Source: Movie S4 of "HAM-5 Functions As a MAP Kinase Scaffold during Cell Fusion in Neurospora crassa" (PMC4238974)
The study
Genetically identical germlings and hyphae of this fungus grow towards each other and fuse, which requires a MAP kinase cascade (NRC-1, MEK-2, MAK-2). The authors study HAM-5, a protein already known to be needed for hyphal fusion, using tagged proteins, deletion mutants and live fluorescence microscopy.

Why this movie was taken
It compares one cascade member, the MAPKK MEK-2 tagged with mCherry (red), in living hyphae with and without the ham-5 gene. Top row: wild type (WT + MEK2-mCherry). Bottom row: the deletion strain (Δham-5 + MEK2-mCherry). Left panels are brightfield, right panels mCherry fluorescence of the same fields. Hyphae are divided into compartments by septa (cross-walls with a pore). The printed clock runs from 00:00:00 to 00:04:30 (4.5 min), in 10 frames, so about 30 s apart if evenly spaced. No scale bar is shown in the frames.

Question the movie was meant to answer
Where is MEK-2-mCherry located within hyphae, and does its distribution differ between wild type and the strain lacking ham-5?

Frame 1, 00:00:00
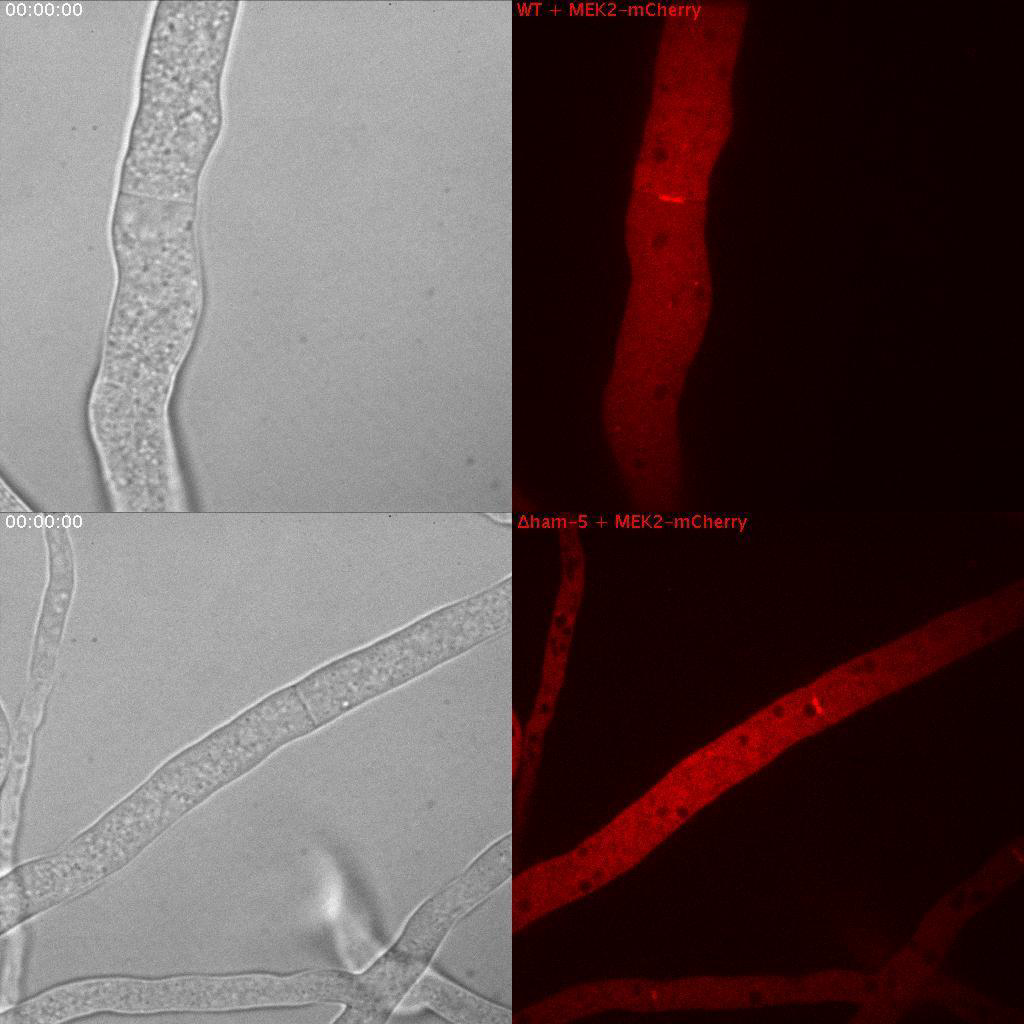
These hyphae are multinucleate tubes divided by septa, whose central pores normally let cytoplasm, and often organelles, pass between compartments. MEK-2 is the middle kinase of the fusion cascade: NRC-1 activates it, and it in turn activates MAK-2. Earlier work shows that fusion needs both this cascade and HAM-5, so the movie asks whether HAM-5 also determines where MEK-2 resides, as a scaffold or recruiting factor might.

At the start, MEK-2-mCherry fills the cytoplasm of both strains, as expected for a largely soluble kinase. It is excluded from small round bodies, which could be vacuoles or nuclei; no marker here distinguishes them. MEK-2 is also concentrated at the septum, where a short bright bar matches the cross-wall in brightfield. The bar covers only the middle quarter to third of the wild-type septum, which suggests enrichment around the pore, although the pore itself is not resolved. On one side of this septum the cytoplasm is poor in granules and somewhat weaker in MEK-2, so the two compartments are not fully mixed.

The main Δham-5 hypha carries a bar spanning a similar fraction of its septum, and two other Δham-5 hyphae have a short bar and a fainter streak. HAM-5 is evidently not essential for MEK-2 to accumulate there. Whether it affects the amount or turnover remains open, since brightness may reflect expression or focus. The signal shows the protein's location, not kinase activity, and no fusion is visible.

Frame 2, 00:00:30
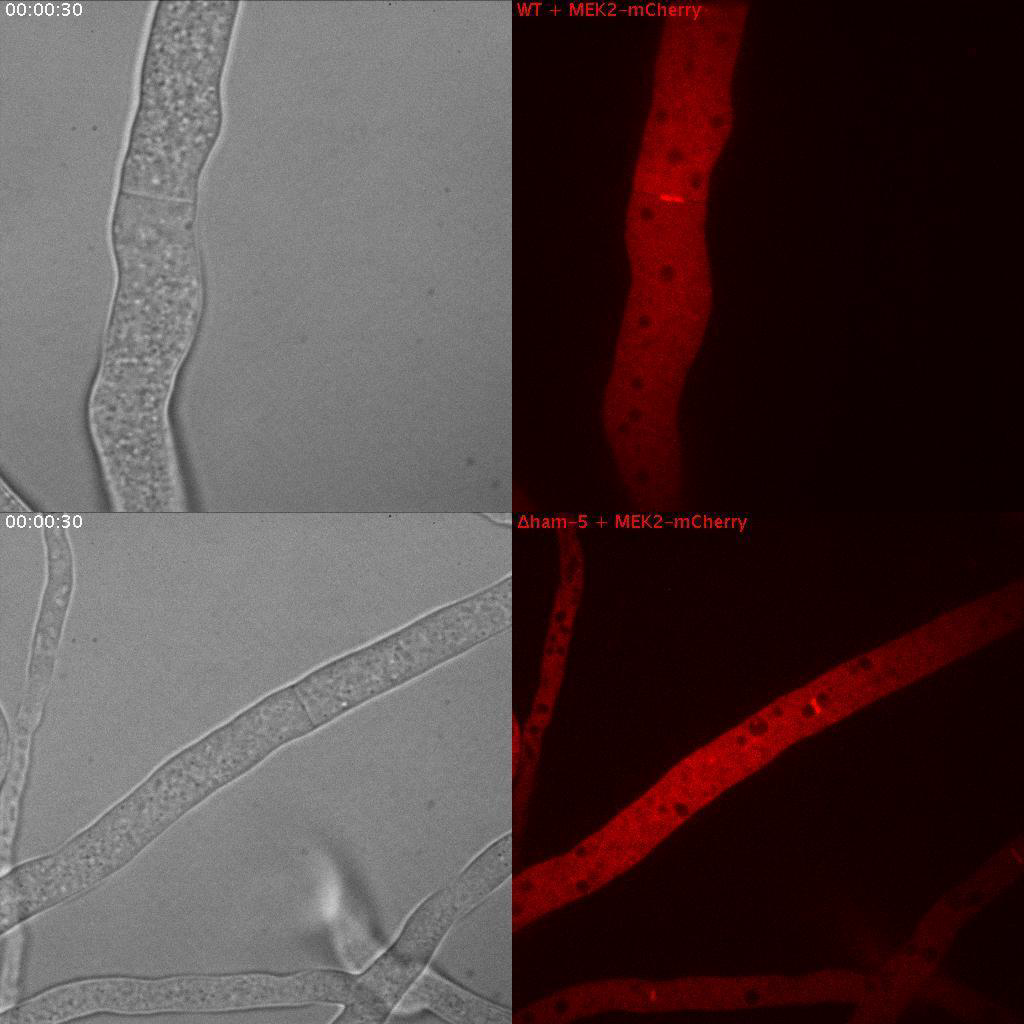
MEK-2 stays at the septum while the cytoplasm around it rearranges. In both strains the bar holds its position and extent on the cross-wall. Over the same 30 s, the brightfield granules shift and the MEK-2-excluded bodies change position and number in the focal plane, with several now close to the wild-type septum. The bar is therefore unlikely to be a passing organelle or a chance pile-up of cytoplasm. MEK-2 is probably bound to something fixed at the septum, although individual molecules could still exchange with the soluble pool.

The Δham-5 hypha retains its bar just as the wild type does, so over this interval HAM-5 is not needed to keep MEK-2 there. The excluded bodies probably move by cytoplasmic flow or motor-driven transport, but 30 s gaps are too long to follow each one, and some may simply have entered or left focus. None is seen crossing a septum, so the frames do not show whether the pores are open.

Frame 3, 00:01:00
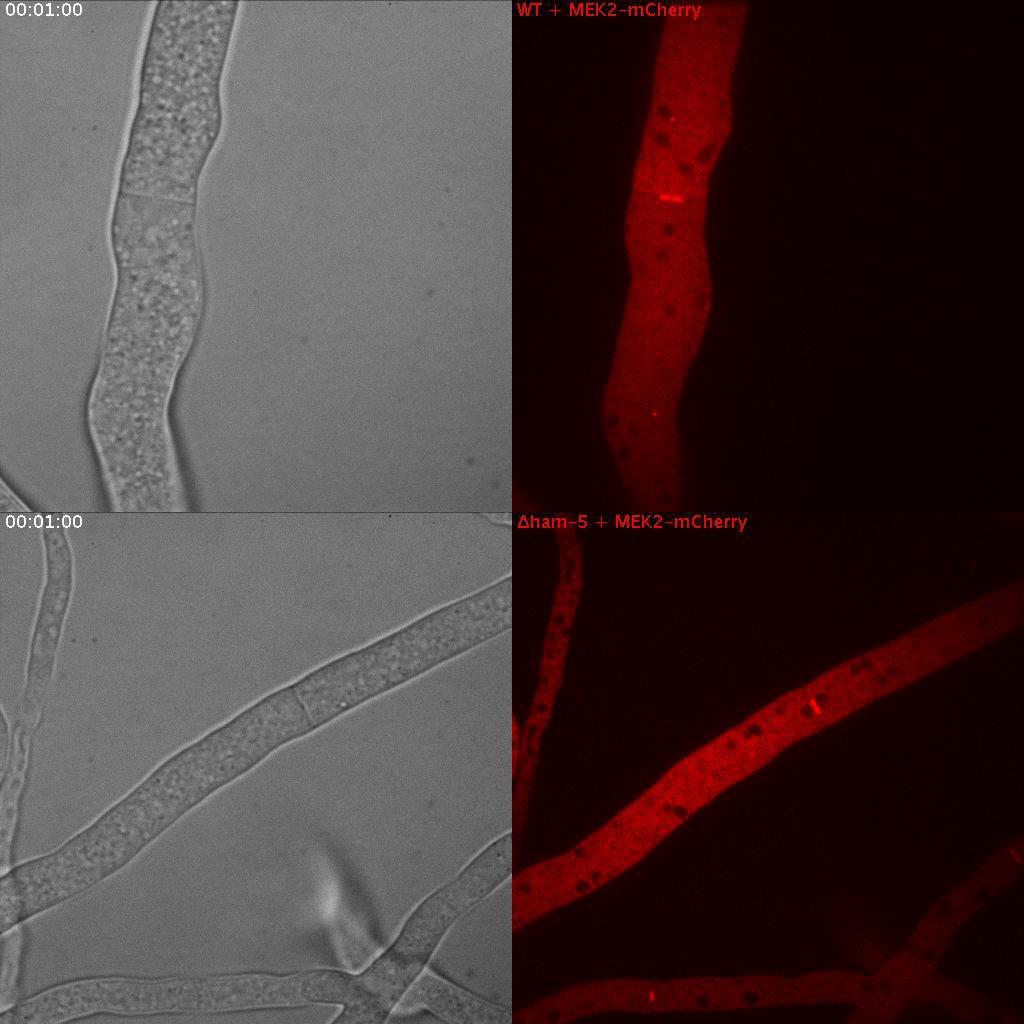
MEK-2 remains anchored at the septum through a full minute in both strains, while the excluded bodies keep rearranging. In Δham-5, a thinner neighbouring hypha also keeps a short, fixed MEK-2 bar across its middle. It probably marks another septum, although the cross-wall is not clear there in brightfield. Septal retention without HAM-5 is therefore probably not peculiar to one compartment.

Not every excluded body moves freely: those flanking the main Δham-5 septum stay close to it across both frames, while others along the hypha shift. They may be tethered or held up near the pore, or different bodies may have replaced them between frames.

In the wild type, a few tiny MEK-2 points are visible away from the septum, one of them, near the lateral wall, clearly brighter than any seen before. They could be small protein assemblies or vesicle-associated MEK-2, but a single appearance could be noise or a focus change. The main Δham-5 hypha has a mottled cytoplasm with weaker specks of its own, so its lack of such points cannot be assumed. Only recurrence in the wild type, without comparable points in Δham-5, would suggest a HAM-5-dependent pool.

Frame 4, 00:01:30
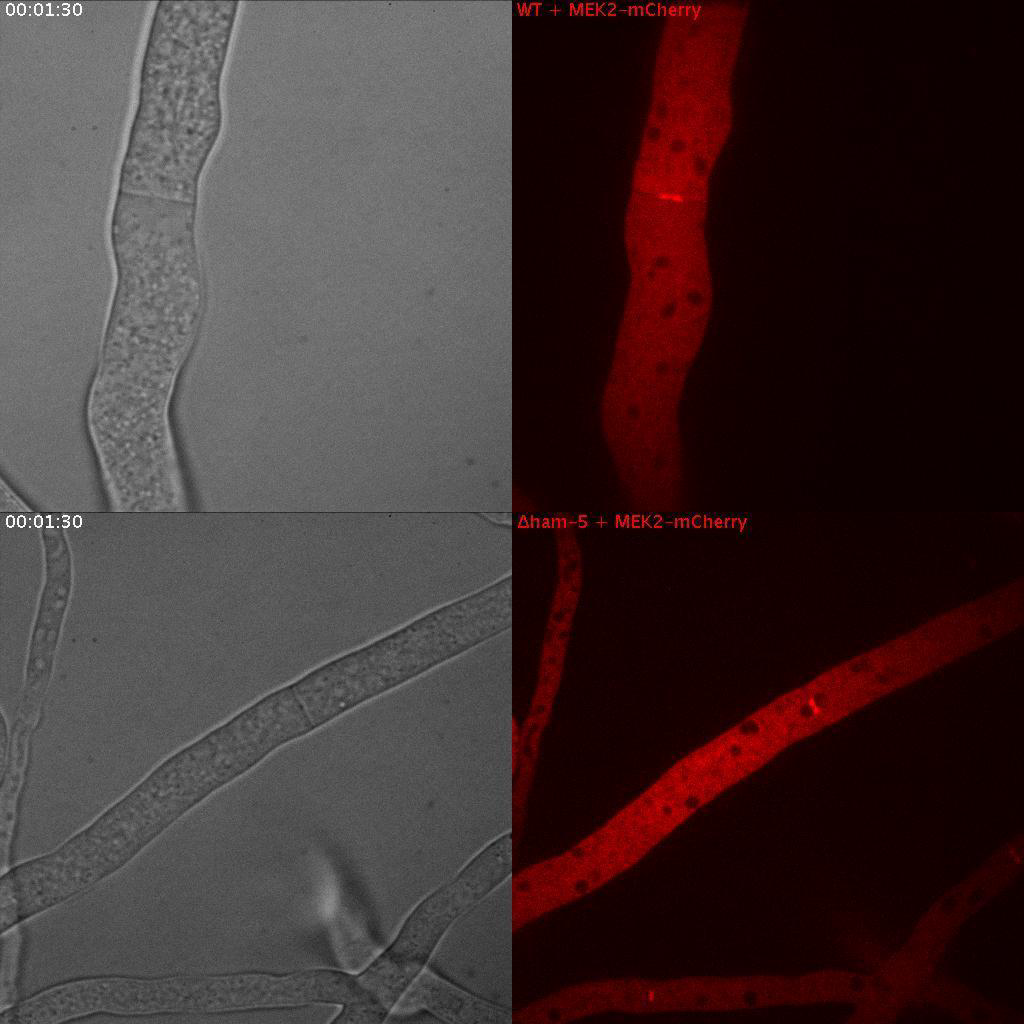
MEK-2 stays at the septum while its smaller points in the wild-type cytoplasm prove short-lived. The points seen 30 s earlier, including the one near the lateral wall, are gone or out of focus. They could have been mobile vesicles or assemblies, or noise, and the case for a stable HAM-5-dependent pool is now weaker.

The wild-type cross-wall appears as a faint MEK-2-poor line on either side of the central bar, supporting accumulation around the pore region rather than along the whole septum. In Δham-5, both the main septum and the thinner hypha keep their bars. The main bar looks slightly more irregular, but a small tilt or focus change could explain that.

The excluded bodies again redistribute in both strains, while those beside the main Δham-5 septum stay close to it, consistent with local tethering or obstruction. Neither cytoplasmic rearrangement nor loss of HAM-5 has dislodged septal MEK-2 over these 90 s.

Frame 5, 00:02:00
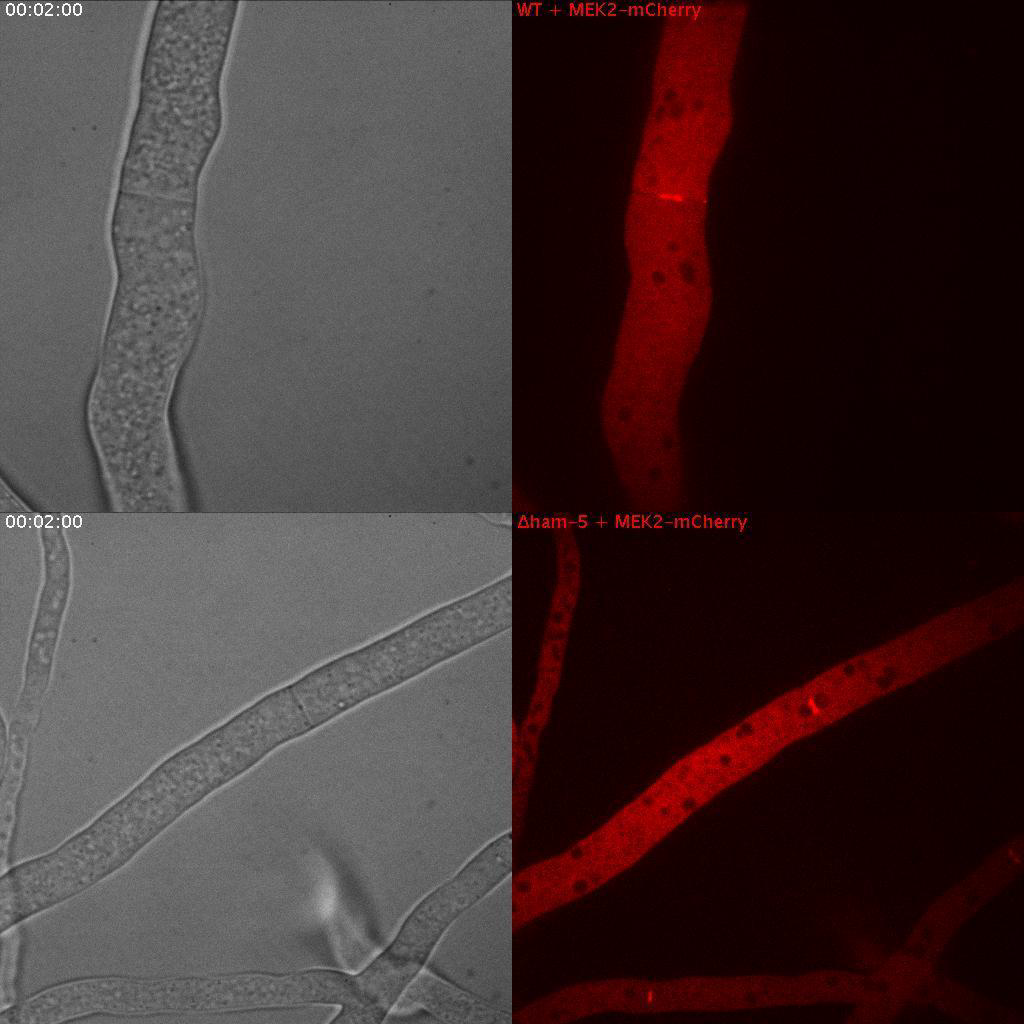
MEK-2 stays bound at the septum at 2 min while the wild-type cytoplasm around it turns over. Granules now fill the zone beside the wild-type cross-wall that was granule-poor for the first 90 s, so organelles have moved into it. In the neighbouring compartment, the excluded bodies that lay within about half a hyphal width of the cross-wall are gone from there, and a cluster now sits farther away. Yet the MEK-2 bar has neither shifted nor spread. Its retention therefore does not depend on which organelles happen to be nearby. A tiny MEK-2 point now appears where this septum meets the lateral wall; given how briefly the earlier points lasted, it could be a transient assembly or noise.

In Δham-5, the main bar again looks like a compact line, so its earlier irregularity was probably a focus effect rather than loss of MEK-2. The thinner hypha keeps its bar too. Excluded bodies still flank the main Δham-5 septum, unlike in the wild type, but one hypha of each strain cannot show that HAM-5 affects organelle movement.

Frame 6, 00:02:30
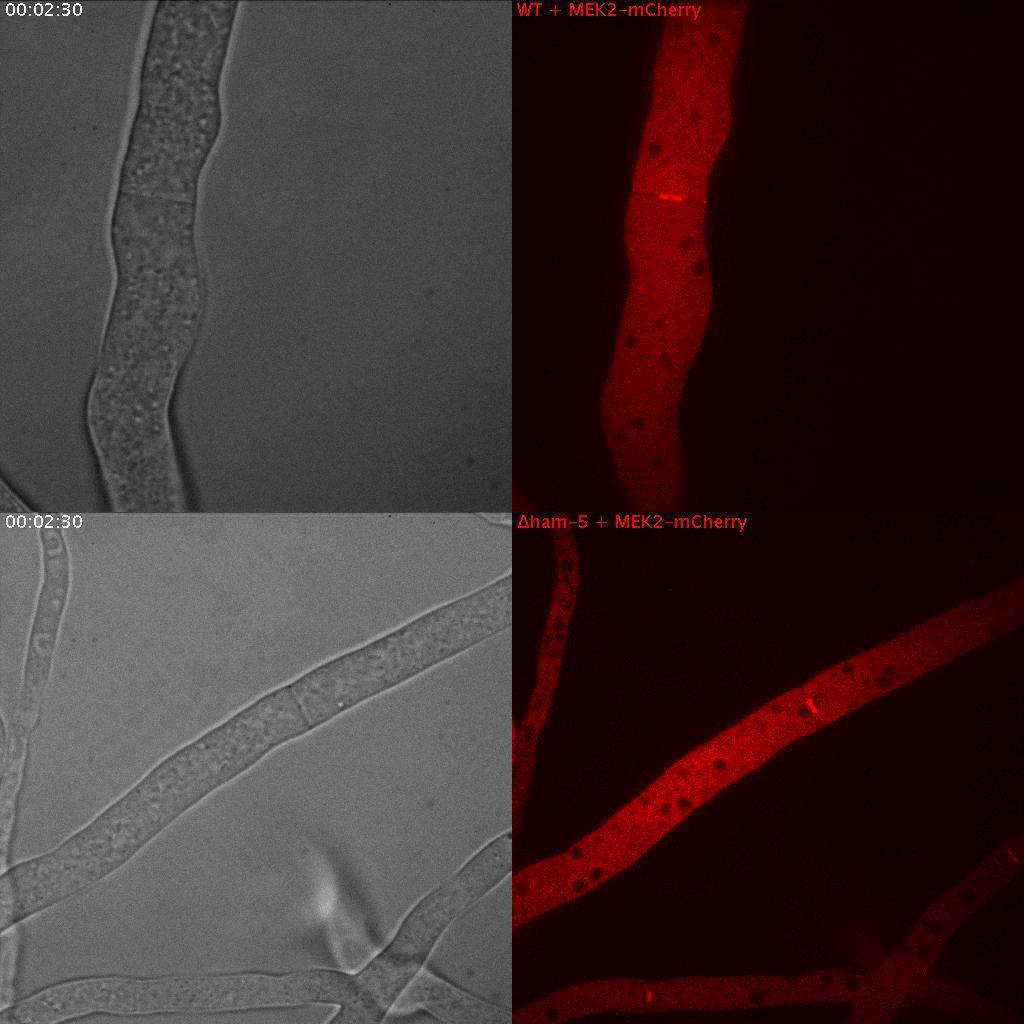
MEK-2 remains fixed at the septum at 2.5 min in both strains, with the main Δham-5 bar and the one in the thinner hypha still in place. The wild-type bar now looks more clearly divided in two, which would fit MEK-2 lying on either side of, or in a ring around, the pore. However, a shallower dip lay at the same spot in earlier frames, and it falls on a compression-block boundary, so the division may not be biological.

The MEK-2 point where the wild-type septum meets the lateral wall is still there, about as strong as 30 s ago. Unlike the earlier points it has recurred in the same place, so noise is less likely and a small septum-associated pool is possible.

The wild-type excluded bodies have again been largely reshuffled, and the cluster in the compartment across the septum has dispersed or left focus. In Δham-5, several groups along the hypha, as well as a body beside the septum, are nearly where they were, so slow movement there is not confined to the pore region. Local differences in cytoplasmic flow could explain this without any role for HAM-5.

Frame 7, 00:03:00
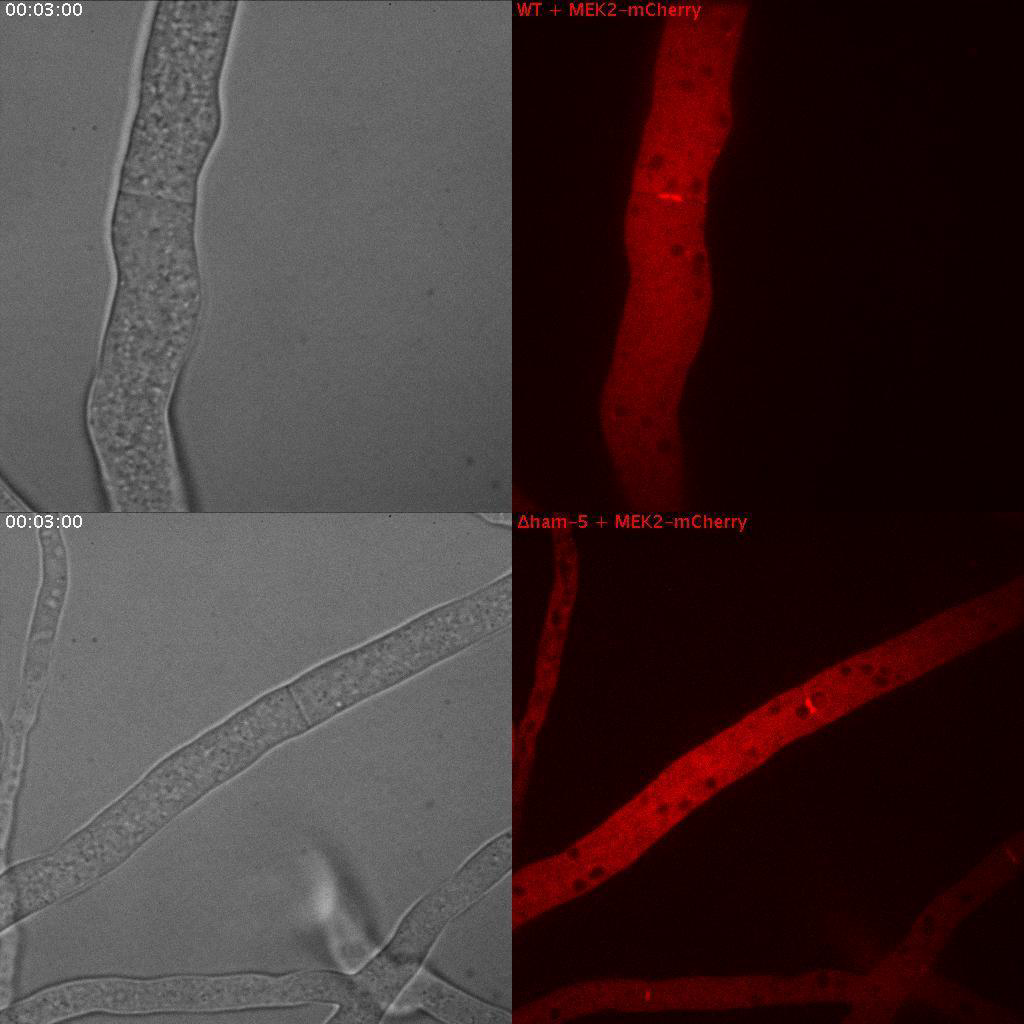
MEK-2 keeps its septal position through 3 min in both strains, which strengthens the case that it binds a stable part of the septum and that this binding does not require HAM-5. The wild-type bar looks continuous again, so its apparent division 30 s ago was probably noise or focus and gives little support for a ring or a two-sided arrangement. The MEK-2 point at the wild-type lateral wall is now faint at best.

In Δham-5, a weaker strand of MEK-2 seems to run from the main bar toward one lateral wall. This could be signal along the cross-wall, but a slight tilt would look the same. The bar in the thinner hypha is unchanged.

Excluded bodies have come close to the wild-type septum again, on both sides, without altering its bar. In Δham-5, several groups have shifted only slightly, again suggesting slower local movement, with no crossing of the septum seen.

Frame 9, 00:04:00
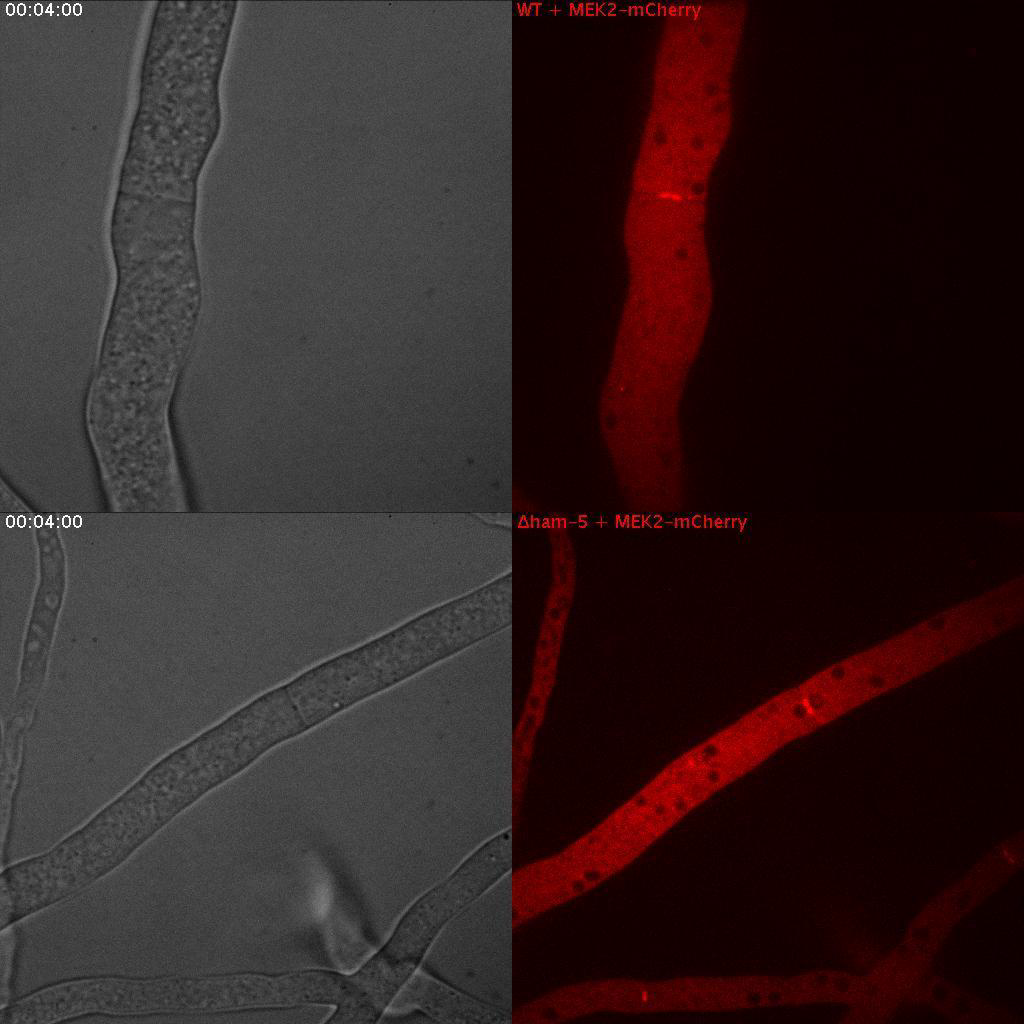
MEK-2 is still held at the septum at 4 min in both strains, even though a full minute has passed since the last frame described. The wild-type bar keeps its central position. Beside it, the cytoplasm is again poor in granules in brightfield, in the same zone that was granule-poor for the first 90 s and filled at 2 min, while MEK-2 still fills it evenly. This is therefore probably a place where organelles thin out repeatedly rather than a vacuole. Across the septum, one excluded body lies against the cross-wall near the lateral wall. A body was near there a minute ago, but bodies move too much here to say it is the same one.

In Δham-5, the main bar and the one in the thinner hypha persist, as does the fainter MEK-2 streak across another branch where it leaves the field. That streak has been there since the start and may mark a third septum. Excluded bodies still flank the main septum. Small, weak MEK-2 points in the main Δham-5 hypha, some beside excluded bodies, resemble specks present there from the first frame, and a brighter one appears in the wild type near its lateral wall. If the Δham-5 specks are real, such points do not strictly require HAM-5, which further weakens the earlier idea of a HAM-5-dependent pool.

